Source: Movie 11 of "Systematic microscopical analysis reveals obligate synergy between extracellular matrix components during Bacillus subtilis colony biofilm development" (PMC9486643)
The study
The authors use time-lapse confocal imaging to follow colony biofilms of strain NCIB 3610 and mutants lacking extracellular matrix genes, from deposition of cells on agar onwards.

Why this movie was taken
It belongs to a series on the outer edge of the colony, imaged from about 10.5 h after spotting. The strain is a deletion of tasA, which encodes a matrix fibre protein. About 20% of founding cells constitutively express GFP (bright); the other 80% are unlabelled, giving contrast within the biomass. B. subtilis grows here as long chains of connected cells. Single greyscale panel, 10x objective, 30 °C, MSgg agar; the colony's outward radial direction runs left to right. One image every 10 min; printed clock 10h:30m to 23h:0m. Scale bar 100 µm.

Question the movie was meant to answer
How does the biomass at the colony edge move and change over time without TasA?

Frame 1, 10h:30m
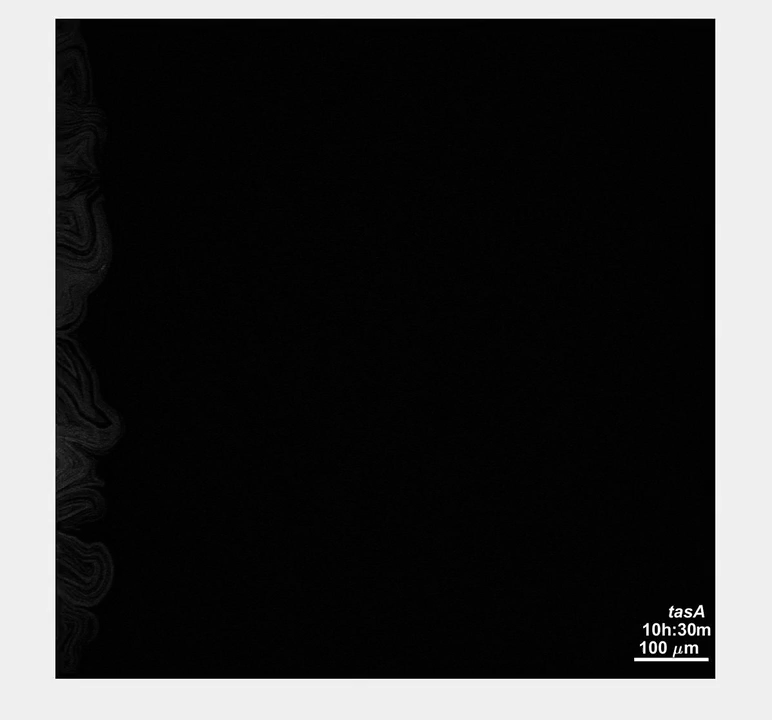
A *B. subtilis* colony is expanding over MSgg agar as bundles of long chains, because daughter cells stay joined after division. Every cell in a chain descends from one founder, so a GFP chain is a continuous labelled lineage running among unlabelled kin. As cells elongate along a chain whose sides are confined by neighbours and by agar friction, the chain is compressed and tends to buckle into loops, which push the edge outward. In wild-type biofilms, matrix made of EPS polysaccharide, TasA fibres and the BslA surface coat binds chains together; EPS also helps colonies spread, probably partly by drawing water from the agar osmotically. This strain can't make TasA, so the movie asks whether the edge can still advance, and whether its chains stay bundled and ordered.

At 10.5 h the mutant has already built a coherent, chained front. Labelled and unlabelled bundles lie side by side in nested, hairpin-like folds, so chaining and buckling clearly don't require TasA. The front bulges into rounded lobes reaching about 50–90 µm into the field, separated by clefts where neighbouring loop systems meet. GFP signal is dim, probably because the biomass is still thin. The agar ahead shows no labelled cells, though unlabelled ones would be invisible.

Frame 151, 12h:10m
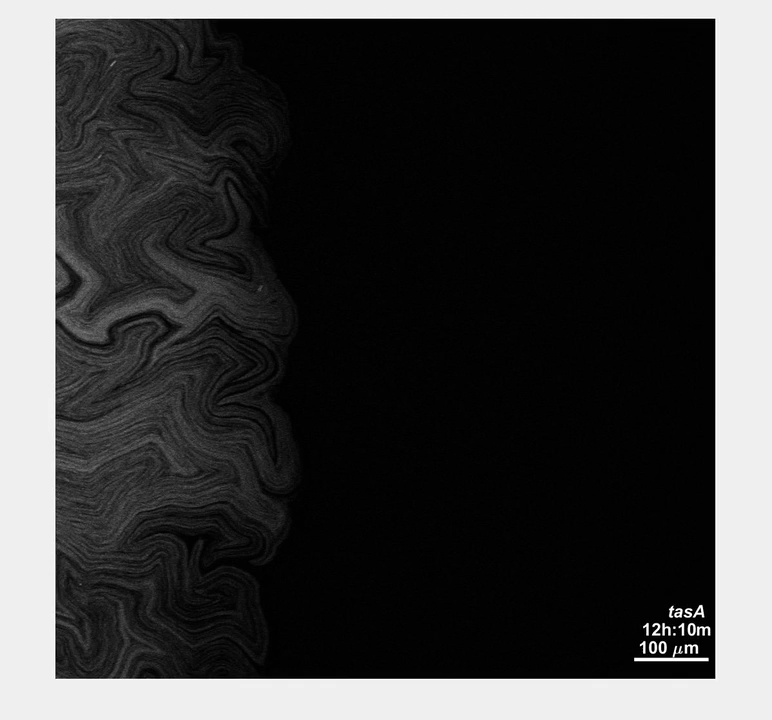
The *tasA* mutant's edge is being pushed outward by growth across a broad band of chains. The leading lobe advances roughly 240 µm in 100 min at a nearly constant 2.3–2.4 µm/min, so spreading clearly doesn't need TasA, though wild type isn't here for comparison. A bright spot behind one lobe's rim travels about 210 µm outward too, showing that biomass is carried with the front. Its distance from the rim also widens, consistent with growth within the edge itself.

Smooth hairpins tighten into zigzags and angular kinks, which suggests chains elongate faster than the advancing edge frees space, so folds buckle again. Labelled and unlabelled bundles remain continuous as they bend, so cohesion survives, perhaps through EPS and cell-to-cell links within chains.

GFP signal swings down and up by roughly 1.5- to 2-fold between successive 10 min images throughout this interval, too abruptly and reversibly for growth, so probably from illumination or detection; the earlier dimness therefore needn't mean thin biomass.

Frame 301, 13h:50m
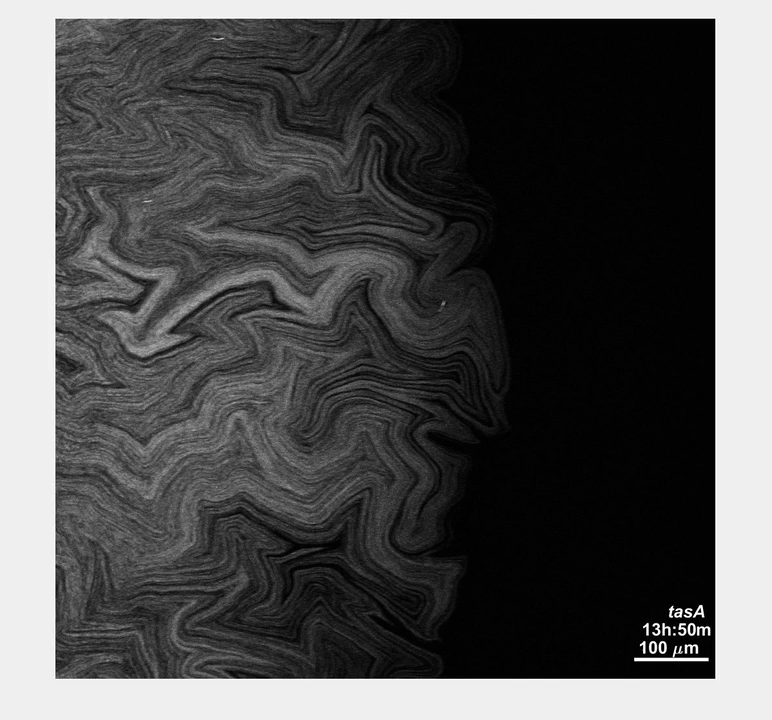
The *tasA* mutant's edge is now visibly stretching as it grows. The leading lobe gains about 280 µm in 100 min, a steady 2.8 µm/min and slightly faster than before, while lobes on either side gain nearer 240 µm. Speed falls off inward: the bright spot behind the rim moves about 245 µm, but a folded GFP bundle some 260 µm back moves only about 90 µm. The distance from that bundle to the rim grows from about 270 to 460 µm, so the rim is carried by growth summed across this band, probably the best-fed biomass.

This velocity gradient draws loops out along the radius. Their arms close together, dark pockets narrow to slivers, and two obliquely lying bright streaks in the interior turn radial. The sharp folds thus reflect stretching as well as the buckling I stressed earlier. Labelled bundles remain traceable throughout, so cohesion persists without TasA. GFP signal dips and then jumps by 13h10m across the field, again too fast for growth.

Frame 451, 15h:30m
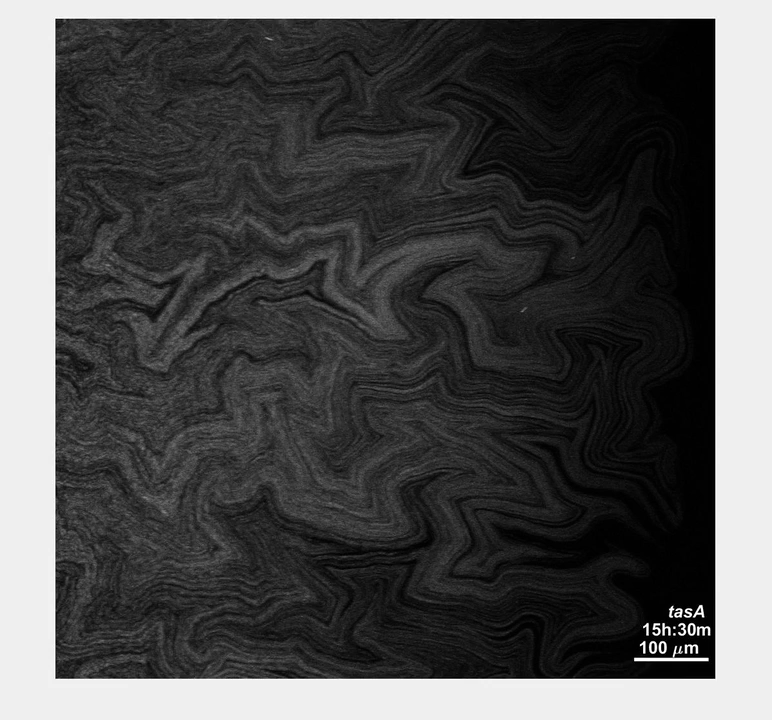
The *tasA* colony now moves mainly through its outermost band, while the biomass it leaves behind comes almost to rest. The leading lobe advances another 240 µm or so (about 2.4 µm/min), and the neighbouring front on one side gains nearer 280 µm, so the edge evens out. The bright spot behind the rim slows steadily from about 1.6 to 0.6 µm/min as its distance from the rim grows from about 90 to 220 µm. The deep folded GFP bundle shifts less than 25 µm. Cells nearer the rim therefore supply most of the advance, perhaps because nutrients run low or friction accumulates farther back.

The slowed biomass crumples instead of stretching: a smooth GFP bundle in the interior becomes a zigzag, and fine ripples spread. Its chains probably still elongate but lack space, so they buckle in place, some perhaps out of plane. Near the rim, folds draw out along the radius, still as continuous bundles. GFP signal repeatedly halves and fully recovers between images and happens to end low, so the final dimming isn't evidence of lost expression.

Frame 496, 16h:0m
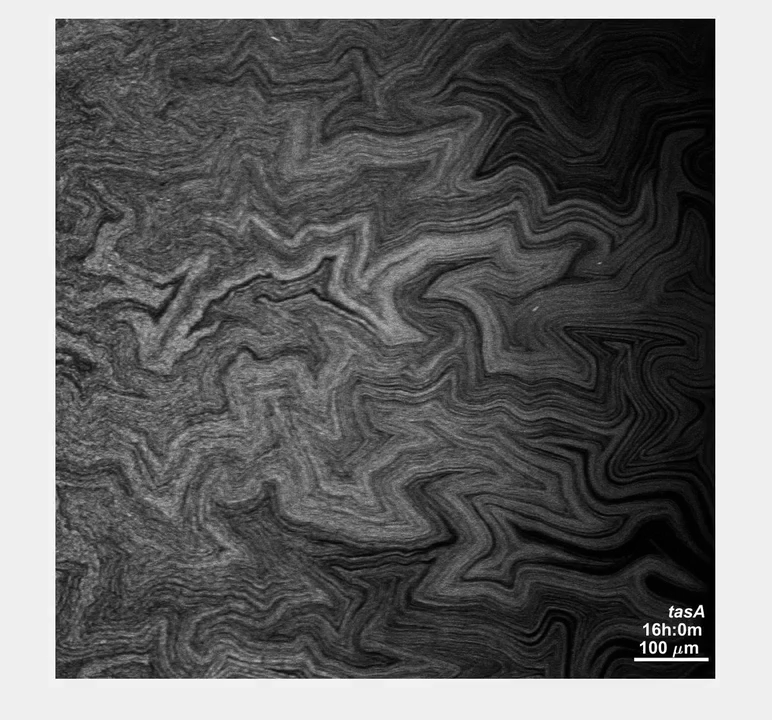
The *tasA* mutant still expands through a graded stretch of its outer biomass. The leading rim moves about 2.6 µm/min in the first 10 min and reaches the limit of view by 15h50m, so advance must now be read from the chains behind it. The bright spot followed earlier travels about 16 µm in 30 min, while a second one farther outward covers about 35 µm, and a GFP fold nearer the front roughly 55 µm. The deep zigzag bundles barely move. Radial distance between the two spots grows from about 67 to 85 µm, equivalent to doubling in roughly 85 min. That rate is plausible for elongating cells, although material squeezed in from the sides could contribute.

Chains here stretch and fold together: bundles just behind the rim sharpen into tight hairpins but stay continuous, so cohesion holds without TasA. GFP signal flickers up, down and up across the field, so the final brightening isn't evidence of increased expression.

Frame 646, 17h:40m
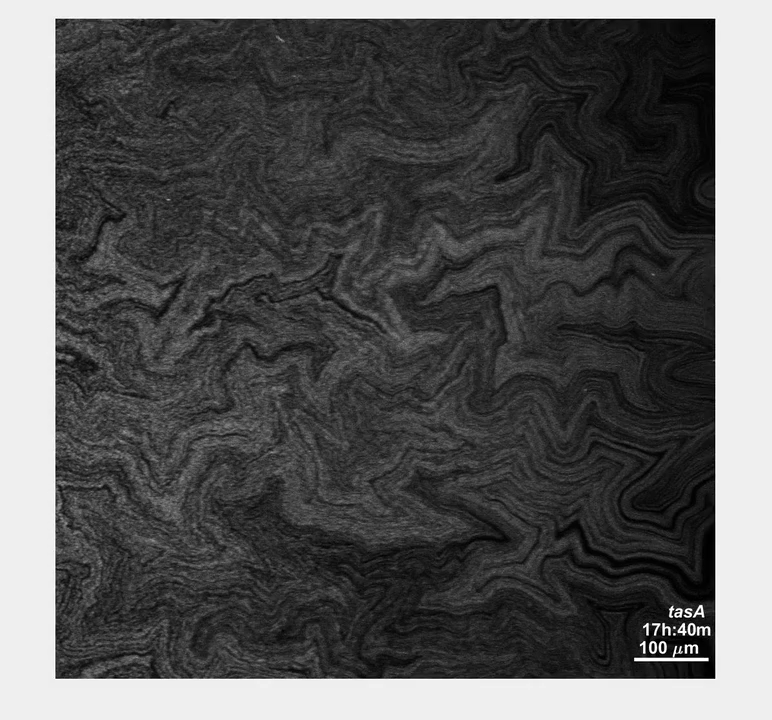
The *tasA* mutant's expansion zone is leaving this biomass behind, while buckling spreads outward into chains that were recently stretching. The outer bright spot moves about 70 µm in 100 min, slowing from roughly 0.9 to 0.4 µm/min. The inner one manages only about 15 µm in the first hour before being lost from view, and the deep zigzags hardly shift. By 17h the spots' separation has grown from about 85 to 120 µm, equivalent to doubling in about 2 h, slower than before, so local stretch is weakening.

GFP bundles that formed smooth arcs at 16h develop sharp corners and zigzags from about 16h50m, probably because cells keep elongating while material ahead no longer clears space. Farther out, unlabelled pockets narrow and fold as neighbouring bundles press together. Many bundles stay continuous without TasA, but interior ones become harder to trace, perhaps through fine buckling or overlying growth. Field-wide GFP brightening and dimming again looks like acquisition.

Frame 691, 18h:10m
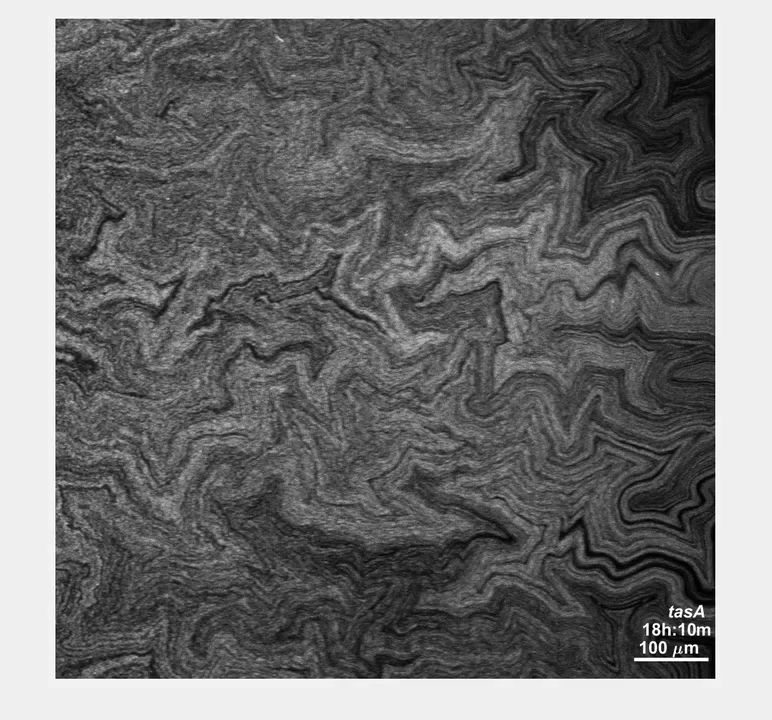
The *tasA* mutant's biomass in view has nearly stopped moving outward, but it still crumples in its outer part. The outer bright spot advances only about 6 µm in 30 min, roughly 0.2 µm/min and about half its last rate, while the deep zigzags stay essentially in place. The rim is out of view, so this needn't mean that the colony has stopped expanding; growth that drives the advance has more likely moved outward with it.

Chains near the outer spot continue to buckle locally. A radial unlabelled streak sharpens its single kink, bending the GFP bundles beside it into a chevron, and neighbouring folds deepen their notches. Residual elongation against confined neighbours would explain bending with so little transport. Bundles there remain continuous without TasA, keeping their neighbours as they fold. GFP signal rises, falls and rises across the field within 30 min, so it again says nothing about expression.

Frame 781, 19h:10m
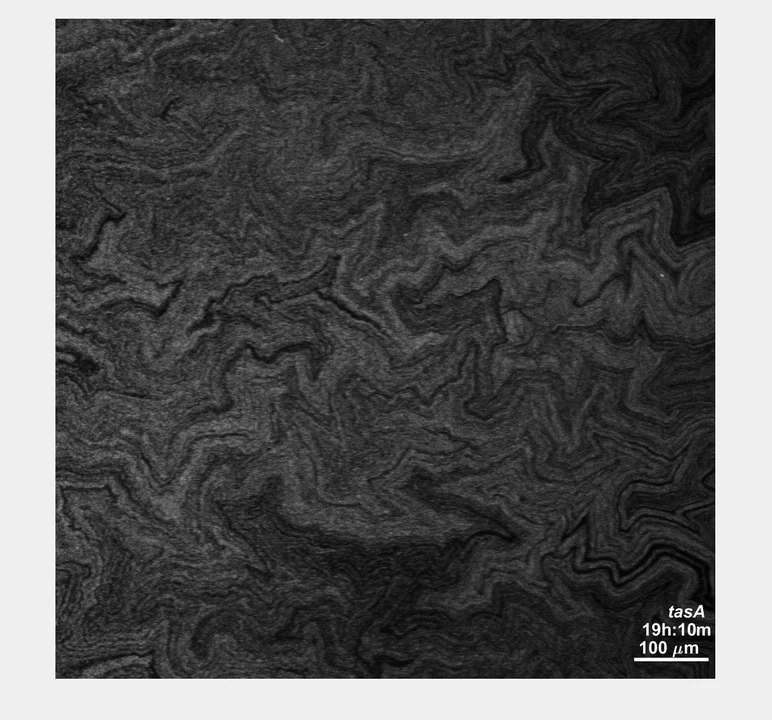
The *tasA* mutant's biomass in view is now almost fixed in place, yet its outer chains keep lengthening enough to fold. The outer bright spot advances only about 7 µm in the hour, roughly 0.1 µm/min and about half its last rate, while the deep zigzags hold their positions. Just outward of that spot's neighbours, a broad GFP arch steepens into a sharp-cornered peak, the notches beside it deepen, and unlabelled pockets toward the front narrow between angular walls. Deformation is thus still greatest on the side nearest the front, as expected if cells there keep better access to nutrients.

Farther back, a bright GFP wedge rounds into a sharply bounded patch about 30 µm across whose texture differs from its surroundings. It may be a bundle squeezed up out of plane, but one optical plane can't confirm this. Most outer bundles remain continuous, so cohesion still survives without TasA. GFP signal alternates between frames, so the dim ending is probably from acquisition, not cell death.

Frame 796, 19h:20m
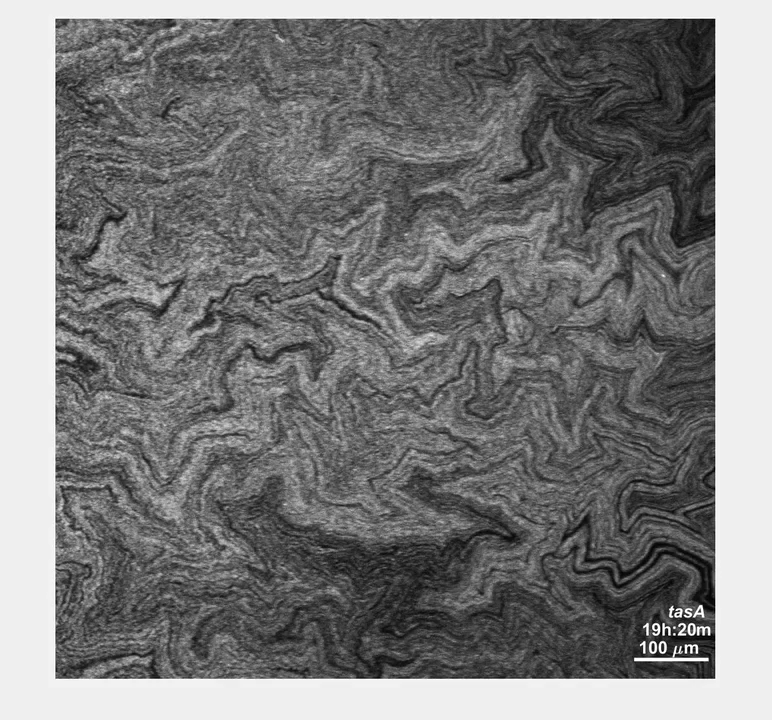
The *tasA* mutant's interior is essentially locked in place over these 10 min, and only the biomass nearest the front still creeps. The deep zigzags hold their places to within a fraction of a µm and the outer bright spot shifts by about 1 µm, in line with its last rate. Beyond that spot chains still move outward by about 1 µm, and by 2–3 µm in one sector. If the biomass were still stretching radially with a 2 h doubling, a 300 µm stretch would lengthen by nearly 20 µm in this time, which would be obvious. So net in-plane expansion has nearly ceased, with a remnant where nutrients are probably best. Cells farther back may have slowed as nutrients run down, or their growth may now go into fine buckling and thickening, which one optical plane can't separate.

Labelled and unlabelled lineages keep sharp borders, so chains aren't intermixing without TasA, and the rounded GFP patch persists. GFP signal rises abruptly across the whole field while the pattern stays fixed, which supports acquisition as the cause of the earlier dimming rather than cell death.

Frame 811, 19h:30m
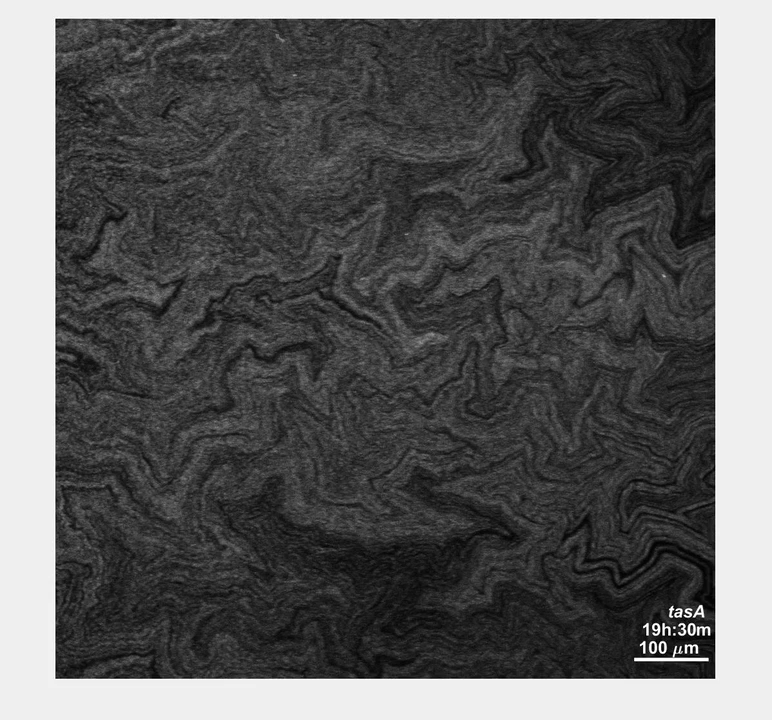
The *tasA* mutant's interior stays locked for another 10 min, while the biomass nearest the front slows further. The interior zigzags keep their corners and the outer bright spot shifts by about 1 µm at most, but one sector beyond it still moves outward by about 2 µm. Net in-plane expansion is therefore dying out from the inside outward, though slow elongation taken up by fine buckling or thickening would escape notice in one optical plane.

GFP signal falls sharply across the whole field while labelled and unlabelled bundles keep their borders. GFP is a stable protein, so halving it by dilution would take roughly a doubling of biomass, which these folds exclude; mass lysis in step across the field is also unlikely. A change in focus or acquisition fits better. The rounded GFP patch now stands out less from its neighbours, so my suggestion that it was squeezed out of plane remains only a guess.

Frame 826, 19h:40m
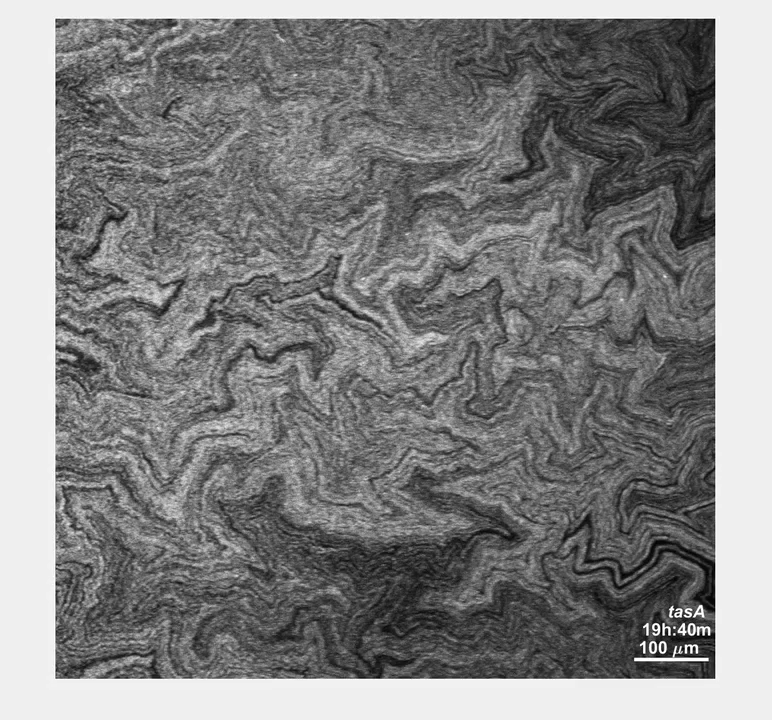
The *tasA* mutant's interior stays locked for a third 10 min interval, and the remaining creep nearest the front keeps fading. The deep zigzags keep their corners and the outer bright spot shifts by no more than about 1 µm; one outermost sector still advances by about 1.5 µm, and by about 6 µm over these 30 min. Radial stretch at the earlier 2 h doubling would have lengthened a 300 µm segment by nearly 60 µm, so in-plane expansion has practically ended in the interior and is small even at the front side. Slow growth into fine buckling or thickness remains possible.

GFP signal returns across the whole field in the same lineages with the same borders. Lysed cells couldn't restore it, and new GFP synthesis would hardly brighten every bundle in step within 10 min, so the preceding dimness was almost certainly from focus or acquisition. The rounded GFP patch is distinct again, so its apparent fading at 19h30m was probably lost contrast rather than a structural change.

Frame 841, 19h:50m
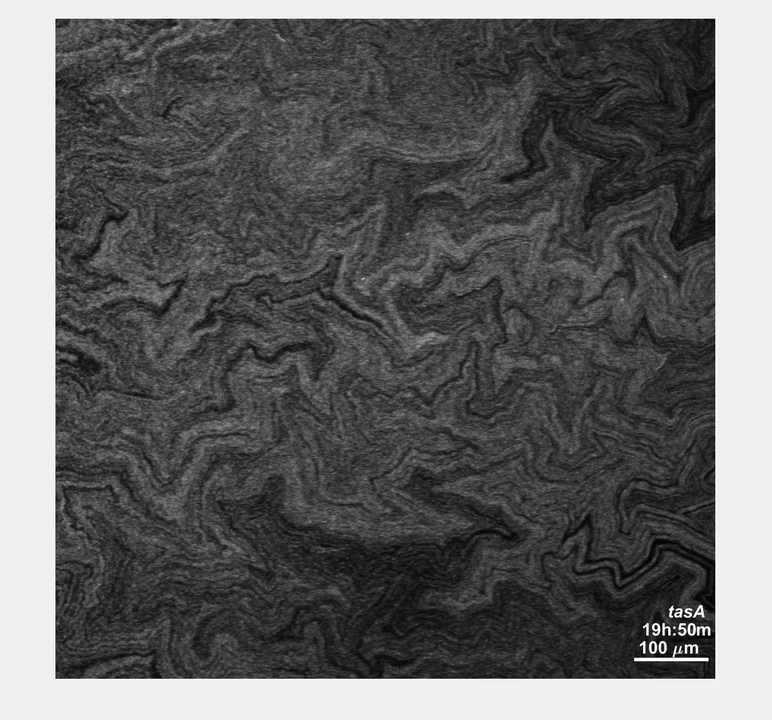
The *tasA* mutant's interior doesn't visibly move or refold in a fourth 10 min interval, and nearest the front outward creep falls to about 1 µm in the sector where it lasts longest. The outer bright spot stays within about 1 µm of its place and the interior zigzags keep their corners. The interior bends also don't relax now that outward transport there has ended. Crowding by neighbouring chains and friction with the agar probably hold them, perhaps with help from the remaining matrix, so keeping a folded pattern over this period doesn't require TasA fibres. Slow residual growth could also keep the chains compressed, and these frames can't separate that from passive locking.

GFP signal falls again by a similar factor across the whole field, and fine labelled and unlabelled strands stay about as well resolved as before. That favours a change in illumination or detection over the focus shift I also allowed, and gives no sign of lysis or lost expression.

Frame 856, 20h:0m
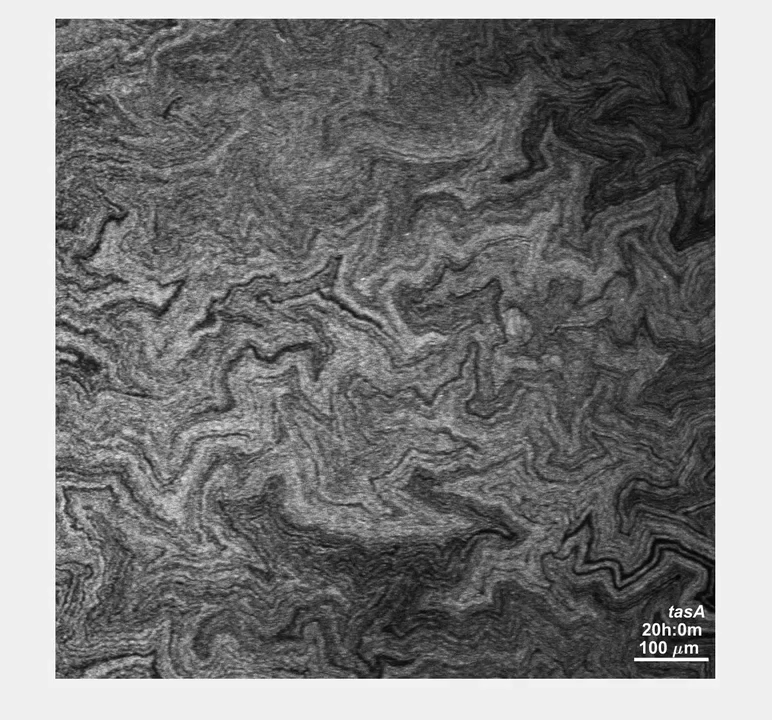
The *tasA* mutant's interior stays locked for a fifth 10 min interval, and creep nearest the front has almost died away, to about 1 µm where it is greatest. Over the past 50 min that outermost sector has moved about 8 µm while interior folds have shifted by less than 1 µm. Substantial in-plane elongation is therefore over, though slow thickening or fine buckling could continue unseen.

GFP signal rises strongly in the interior but hardly at all in the biomass nearest the front, and one outermost sector even dims slightly. A simple change in illumination or detector gain should scale all GFP bundles alike, as the earlier even swings did, so this time a shift or tilt of the focal plane through biomass of uneven height seems likelier, perhaps because the colony slopes toward its edge. Faster GFP synthesis in the interior cells alone is improbable within 10 min. The rounded GFP patch stands out again, which fits local relief but doesn't prove it was squeezed out of plane.

